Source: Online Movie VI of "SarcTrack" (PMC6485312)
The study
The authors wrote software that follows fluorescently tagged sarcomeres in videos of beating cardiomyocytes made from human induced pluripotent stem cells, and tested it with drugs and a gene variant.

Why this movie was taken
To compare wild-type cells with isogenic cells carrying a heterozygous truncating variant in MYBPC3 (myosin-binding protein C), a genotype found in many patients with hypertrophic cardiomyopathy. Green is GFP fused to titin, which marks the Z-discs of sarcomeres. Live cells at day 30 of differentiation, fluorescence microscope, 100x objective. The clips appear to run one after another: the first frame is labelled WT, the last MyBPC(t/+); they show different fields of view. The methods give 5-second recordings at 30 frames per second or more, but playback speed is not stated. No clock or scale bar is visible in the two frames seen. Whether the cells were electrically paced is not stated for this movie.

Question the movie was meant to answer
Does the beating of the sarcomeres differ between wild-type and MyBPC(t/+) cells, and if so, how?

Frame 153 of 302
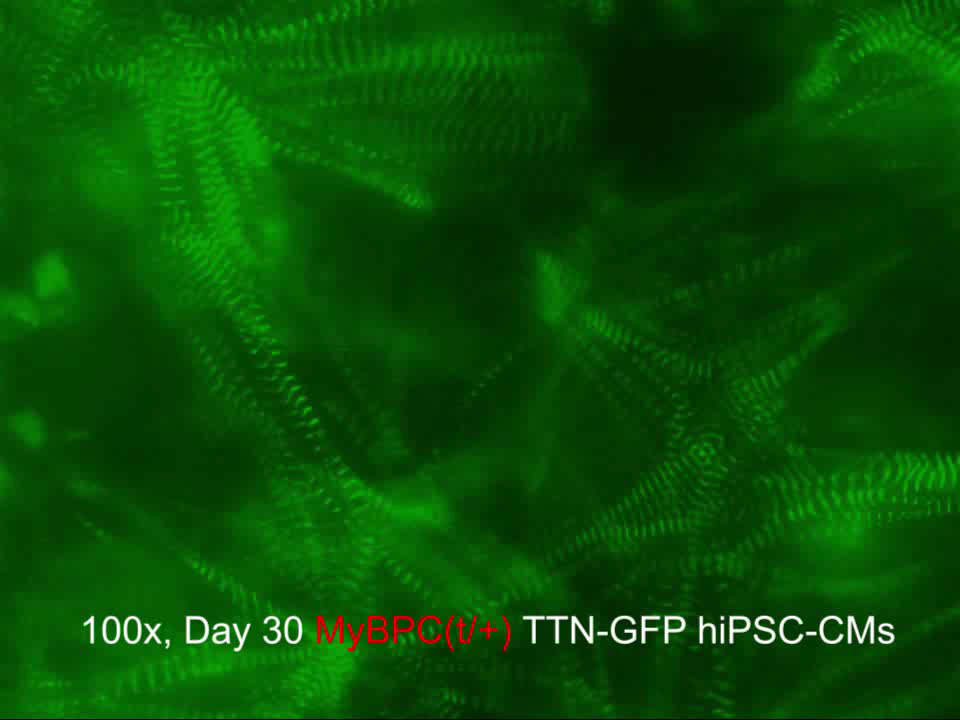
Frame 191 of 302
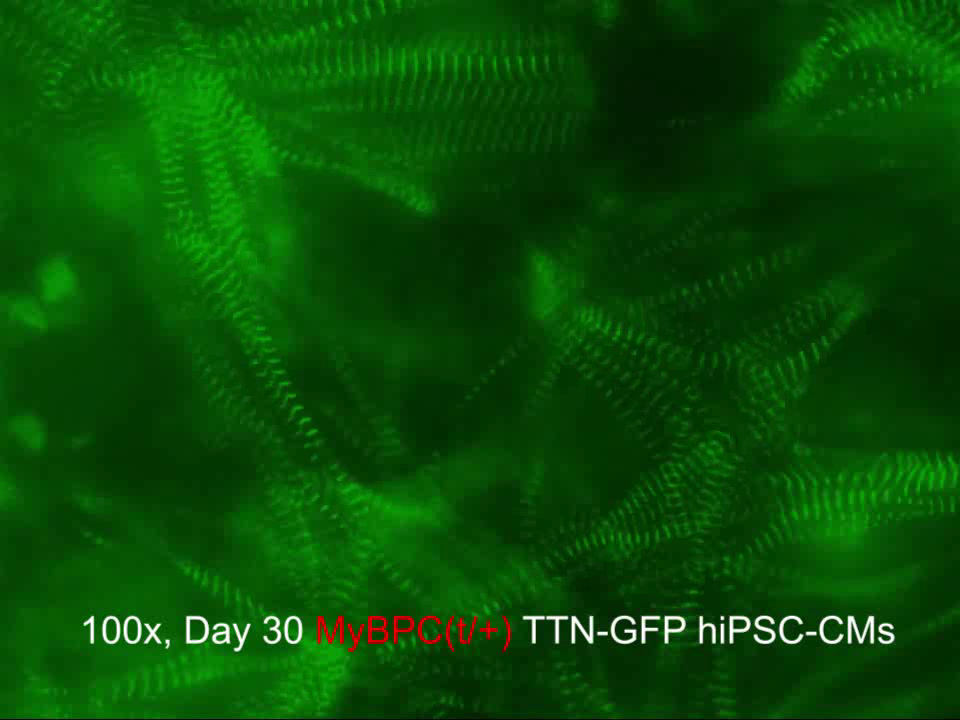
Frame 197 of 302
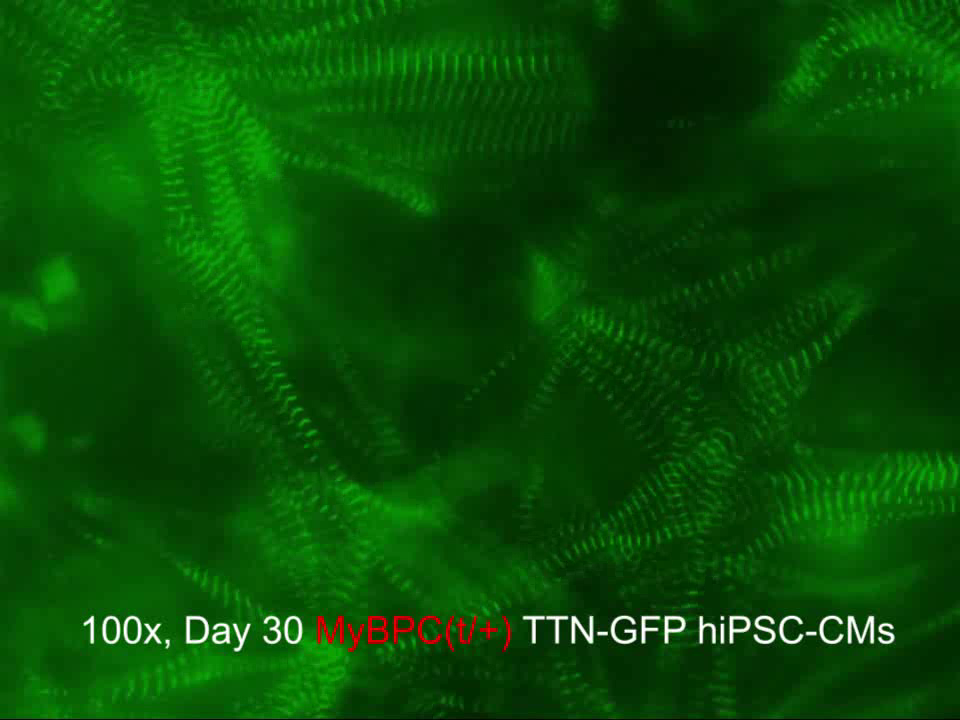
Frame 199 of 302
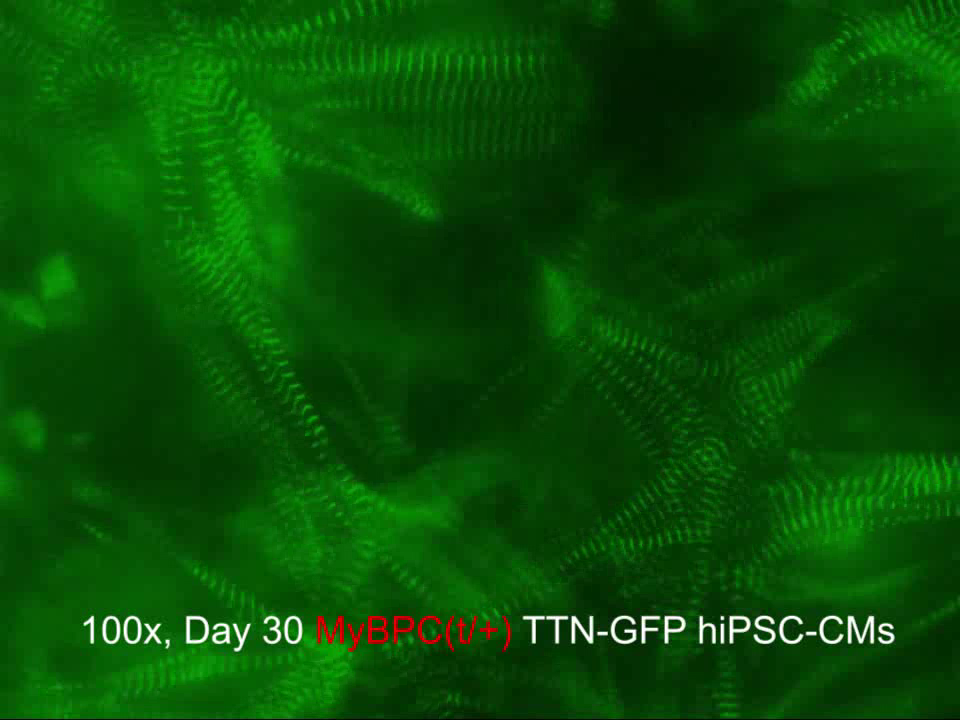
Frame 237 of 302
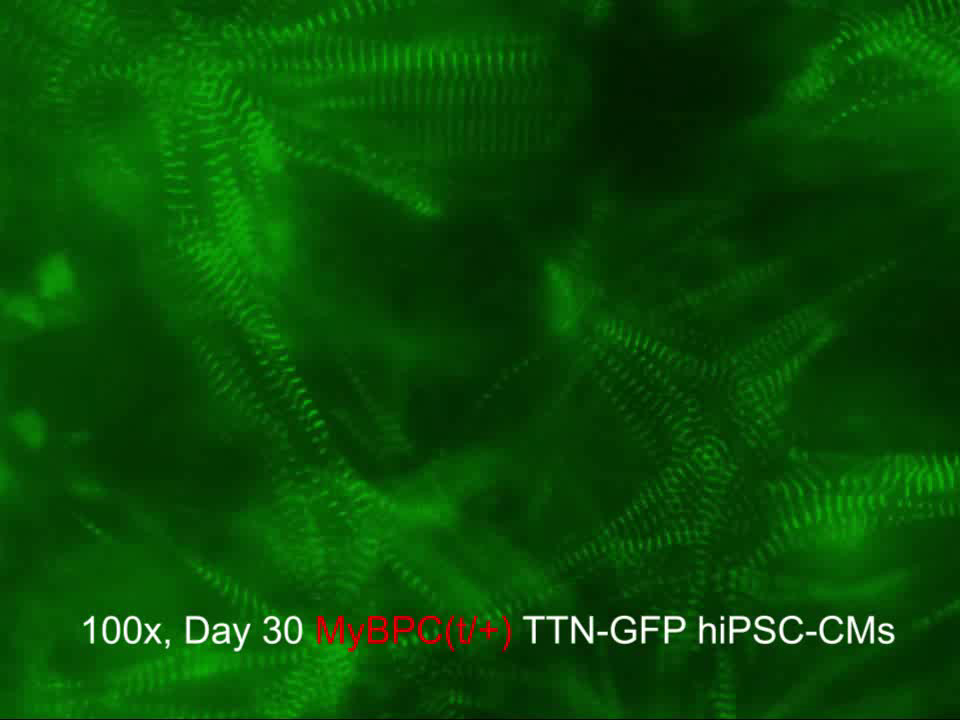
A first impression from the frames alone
Near-concentric Z-disc rings at the hub close with each beat and reopen after the arms have extended. Seen: titin-GFP stripes at the hub form closed rings when the arms are drawn in (frames 181, 199, 237, 267, 302) and looser arcs when the arms are out (197, 224, 259, 284). Per the notes, the rings open only after most arm extension, so hub shape at a given arm length seems to differ between shortening and lengthening. Established: isometric tension can redistribute sarcomere length within a chain during relaxation. Inference: where several chains meet, sarcomeres may be compressed or tilted out of plane, and may relax later because the arms compete across them. A purely optical change as the cell thins is the main alternative.

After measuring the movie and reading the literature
Ring-shaped sarcomere hub shrinks while arms relax
In one beating heart-muscle cell carrying the variant, the ring-shaped centre where contractile arms meet keeps almost the same spacing while the arms shorten, then briefly shrinks by about a sixth in every beat seen as the arms lengthen, while one arm is stretched past its resting length.

First, the limits. This is one hub in one mutant cell. Volumetric imaging, which could exclude a tilt or focus effect, cannot be done from this movie. No second ring hub was found in four other movies, and the three best WT candidates for late shortening did not repeat reliably.

The reader saw hub rings closing when the arms are drawn in, opening when they extend, with a different path each way. The difference in path is real; the closing and opening are not. Ring spacing is 11.4 px with the arms in, 11.7 with them out and 11.8 while they shorten. It falls to 9.7 only while they lengthen, in all three sectors measured. A second analysis, beat by beat, gives 9.4-9.8 px in 4 of 4 complete lengthening phases, and a weaker dip, 10.5, in the partial first one. Both limbs of the loop could be measured in three beats; a skip in the movie removes one.

The neighbouring bundles show what accompanies this. Four sites in the lower-left band and below the hub are also shortest during lengthening, in 4 of 4 beats. One upper-left arm site does the reverse, reaching 12.0-12.2 px against 11.3-11.4 at rest, in 4 of 4. The simplest reading is a tug-of-war: the arms shorten first and hold the hub near its resting spacing; when an upper arm lets go, the hub and lower bands shorten and stretch it. The spacings and their order are seen. Activation, force and direction of pull are inferred, and passive recoil would look similar.

Compression was a serious suspect. Keyframes come every 12 frames and distort the hub. The five keyframes within lengthening all show reduced spacing, 10.4-11.1 px, but none lies at mid-lengthening, so the full depth rests on predicted frames. Some arms lose detail during lengthening, so blur or defocus is likely there; hub detail is equal in both directions. A coarse grid also found only 2 of 92 late-shortening windows in this field, so the behaviour is local.

Figure 6 of the paper plots only field averages for this experiment; the other figures and supplement pages opened show no regional timing. The general behaviour is known: sarcomeres give during myofibril relaxation, and sarcomeres in iPSC cardiomyocytes compete and overextend. What is left is a repeatable version at a ring-shaped junction. It says nothing yet about MYBPC3.

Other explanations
1. Optical tilt, or a dome cut at a new focal level (about 20%): detail falls in lengthening at several sites (upper-left arm 3.9 vs 5.1 in shortening, top fan 2.6 vs 3.6), so some defocus or motion blur is likely. Against: hub detail is equal in both directions (7.0 vs 7.05); a 17% fall by tilt needs about 34 degrees in all sectors (calculated); nearby linear bands shorten while an arm lengthens. The needed test, fast volumetric imaging, cannot be run here. 
2. Video compression (about 5%): distorts frames and may exaggerate depth, but the five lengthening keyframes all show reduced period, and opening falls between keyframes in three beats. 
3. Hub follows arm span along one path: rejected, 11.6-11.8 vs 9.4-9.8 px at intermediate span (3 beats with both limbs). Spans are similar, not identical (normalised 0.39-0.43 vs 0.55-0.75), but the plateaus at both ends are 11.2-11.8, so span alone cannot give 9.4-9.8. 
4. Passive recoil or pull by a neighbouring cell (about 5%, overlaps the main account): not separable. 
5. MYBPC3 effect: untestable with one field per genotype.

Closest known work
Nearest: PMC13574337 (opened, passages): Z-line-labelled iPSC cardiomyocytes on patterned gels; sarcomeres in a chain compete, with popping often at the end of contraction. Same: some overextend while others shorten. Differs: linear chains, largely stochastic between beats. Left as new: a ring-shaped, multi-directional junction whose late shortening recurs in every complete beat seen, in one cell. 
PMC7932984 (opened, passages): review; in myofibril relaxation sarcomeres stay isometric, then a few weak ones give. Same principle, isolated linear myofibrils. 
PMC13216349 (not opened, abstract opening only): myofibril networks and shear stress in sheep cells, modelled. 
PMC6485312 (source, opened): this movie, field averages only.

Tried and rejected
Keyframe explanation for delayed opening: distorts beat 1 but does not produce the loop. Unconstrained ring search: centre mislocked, replaced by smooth tracking and repeated. Loop in appearance as evidence special to the hub: dropped, since template loops occur at many sites. First span trace clipped at its limit and redone. Upper-right arm and left-head spacings unstable, not used. WT late-shortening candidates: not reproduced beat by beat. A check returned nothing; its hub and WT checks were rerun in a check, its TTN check was not.

